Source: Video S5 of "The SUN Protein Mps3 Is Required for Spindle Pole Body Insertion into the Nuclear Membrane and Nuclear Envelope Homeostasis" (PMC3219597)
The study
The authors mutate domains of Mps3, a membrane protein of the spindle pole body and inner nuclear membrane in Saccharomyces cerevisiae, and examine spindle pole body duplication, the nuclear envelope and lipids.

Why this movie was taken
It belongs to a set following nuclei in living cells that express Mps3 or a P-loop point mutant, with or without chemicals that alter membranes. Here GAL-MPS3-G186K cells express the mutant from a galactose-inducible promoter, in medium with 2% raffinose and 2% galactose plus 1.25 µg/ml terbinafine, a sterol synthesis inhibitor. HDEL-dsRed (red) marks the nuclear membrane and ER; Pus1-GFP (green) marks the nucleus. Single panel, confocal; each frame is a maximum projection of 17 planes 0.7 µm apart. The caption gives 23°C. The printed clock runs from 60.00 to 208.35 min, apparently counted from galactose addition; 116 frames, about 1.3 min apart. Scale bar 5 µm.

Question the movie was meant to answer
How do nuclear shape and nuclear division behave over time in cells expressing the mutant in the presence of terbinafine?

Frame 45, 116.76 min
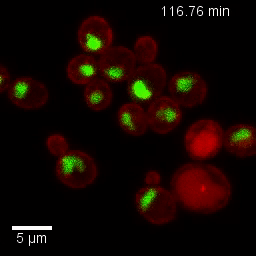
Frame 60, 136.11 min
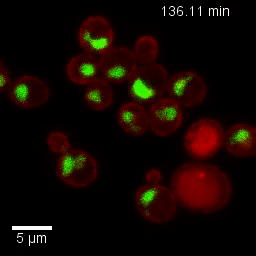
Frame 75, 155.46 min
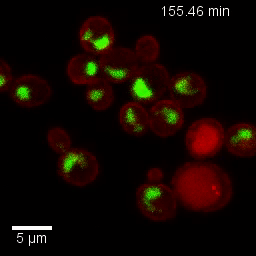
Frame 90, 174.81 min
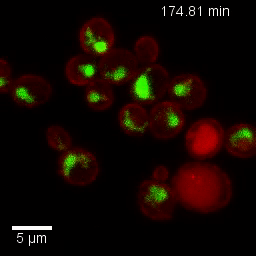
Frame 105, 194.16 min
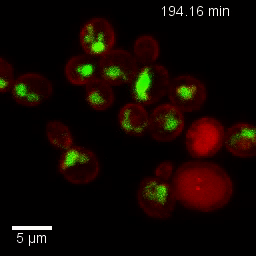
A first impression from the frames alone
A nucleus in an unbudded cell keeps dim arms joined to a much brighter body for over an hour. Seen: a projection appears at about 110-114 min, becomes a knob on a stalk, and by 194-208 min the nucleus is a bright base with two dim arms. The bright body shrinks as the arms grow. Knowledge: a soluble nucleoplasmic reporter should even out within seconds to minutes across an open connection. Inference: the lasting brightness step means that the arms are very thin, are filled with something that excludes Pus1-GFP (nucleolus or chromatin), or sit behind a restricted link. The second arm at a separate site suggests membrane surplus with no single fixed exit point. The lack of a bud argues against a spindle-driven shape.

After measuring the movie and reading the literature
Yeast nucleus grows dim arms beside bright body
In one yeast cell with no visible bud that makes a mutant nuclear-membrane protein, the nucleus slowly grew two dim arms from a bright body; the paper already describes such extensions, and the films cannot tell whether the arms are dim because they are thin, hold different contents, or are partly closed off.

First, what could not be tested: the movies contain no bleaching, no unprojected stacks and no nucleolar, chromatin or spindle marker. The cause of the dim arms is therefore untested.

What is seen: Mps3-G186K makes yeast build too much nuclear membrane. In 1 of 12 nuclei in Video S5, the topmost, a compact nucleus pushes out a projection from about 115 min, which becomes a knob and then a long arm; by 194 min there are two arms on a bright base, lasting to the end. Area above a bright threshold falls by about 31% while the nuclear outline grows by about 58%. The first reader's observation stands. At least 4 of 12 nuclei carry a dim second lobe by frame 112, against 0 of 12 at frame 9.

The brightness step is harder to read. The body is clipped: frame-to-frame noise collapses above level 240. The shaft/body ratio, about 0.25-0.55, is an upper bound. The thinnest shafts and the thicker bases match an evenly filled nucleus seen through a plausible microscope blur. Other points do not: shafts 5-6 px wide reach only 0.25-0.40 at some places, below the simulated range, and clipping makes the shortfall larger. Three lobes 8-12 px wide, in unclipped nuclei, reach only 0.32-0.45. These favour lower Pus1-GFP content, or lobes flat in depth, but the blur was assumed. Thickness alone is thus not established, and neither is a barrier.

Across movies the support is narrower than the raw hits suggest. Late hits were 1 of 18 (S1), 2 of 11 (S2), 3 of 21 (S3) and 2 of 9 (S4). One S3 hit is a dividing nucleus, which serves as positive control with nearly equal lobes (0.88); the S1 hit is unverified, and S2 and S4 include probable background. One S2 cell, without terbinafine, clearly shows the same dim arm and knob, with a ring. So the drug is not required. Whether the control lacks it is unsettled.

The paper covers the shape. Its S5 caption reports several extensions like those without terbinafine, and its S2 caption describes budding and fusing lobes in that same upper-right cell. By EM, extensions occur in all 50 mutant cells, growth is not limited to nucleolar membrane, and the nucleolus is often partitioned. Fins, flares and fingers are known elsewhere.

Verdict: a real, ordinary extension (about 70%), dim through an unresolved mix of thinness and content. A restricted link (about 12%) is possible and untested. Only the lasting brightness difference in one two-armed nucleus goes beyond the paper.

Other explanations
1. Restricted link or internal membranes slowing exchange, about 12%. For: paper's EM shows 2-8 envelope layers and partitioning membranes; some points are dimmer than thickness predicts. Against: not needed for the thinnest shafts or bases; published modelling attributes nucleoplasmic separation in anaphase to shape alone. Exchange untested.
2. Optics and display alone with uniform Pus1-GFP, about 20% (a part of the 70%). For: clipping shown; part of the data fits the simulation. Against: 3 wide dim lobes and several top-cell shaft points fall below prediction.
3. Spindle-driven shape or hidden bud, about 10%. For: the S5 caption says an 'upper center cell' elongates as if entering mitosis, which may be this cell or the neighbour at (143,84); most mutant cells arrest in mitosis. Against: curved two-armed shape, no visible bud. No spindle marker, so untested.
4. Bleaching, damage or autophagic fragments, about 5%. Against: arms stay attached and summed displayed green rises.

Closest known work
Nearest: PMC3219597 (opened, source): same cells, extensions, multiple sites, nucleolar lobes. Left as new: only the description of a lasting brightness difference in one two-armed nucleus, with an upper-bound ratio and no cause.
PMC2222239 (opened): Esc1-induced fin- and ring-like envelope 'escapades', stable for tens of minutes, linked to the nucleolus and excluding chromatin; different protein, double-membrane sheets.
PMC10298490 (opened, review): nucleolar flares, finger-like projections, bilobed nuclei in mitotic arrest; same kind of shape, different cause.
PMC12090705 (opened): rDNA-bearing evaginations after Nem1 depletion.
PMC4102450 (opened): nuclear shape explains nucleoplasmic compartmentalization in anaphase; different state.
PMC6260970: tried, not available.

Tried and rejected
- Red channel as a map of envelope around the arms: rejected, green-linked block patterns.
- Top-cell ratio as a concentration ratio: rejected, clipped body.
- Trait specific to terbinafine: rejected by 1 S2 cell and the S5 caption. Specific to G186K: not settled, as the S1 hit (1 of 18) was not verified.
- Spliced or repeated frames: rejected.
- Thickness as the full explanation: not upheld; several top-cell points and 3 wide lobes are dimmer than simulated.
- The lobe finder under-detects (missed the visible knob at frame 59) and gives some false hits in S2 and S4.
- The automatic scale-bar test caught text instead; scale is from the drawn bar, about 39.7 px per 5 µm.
- Searches found no direct measurement of Pus1-GFP exclusion from the nucleolus.

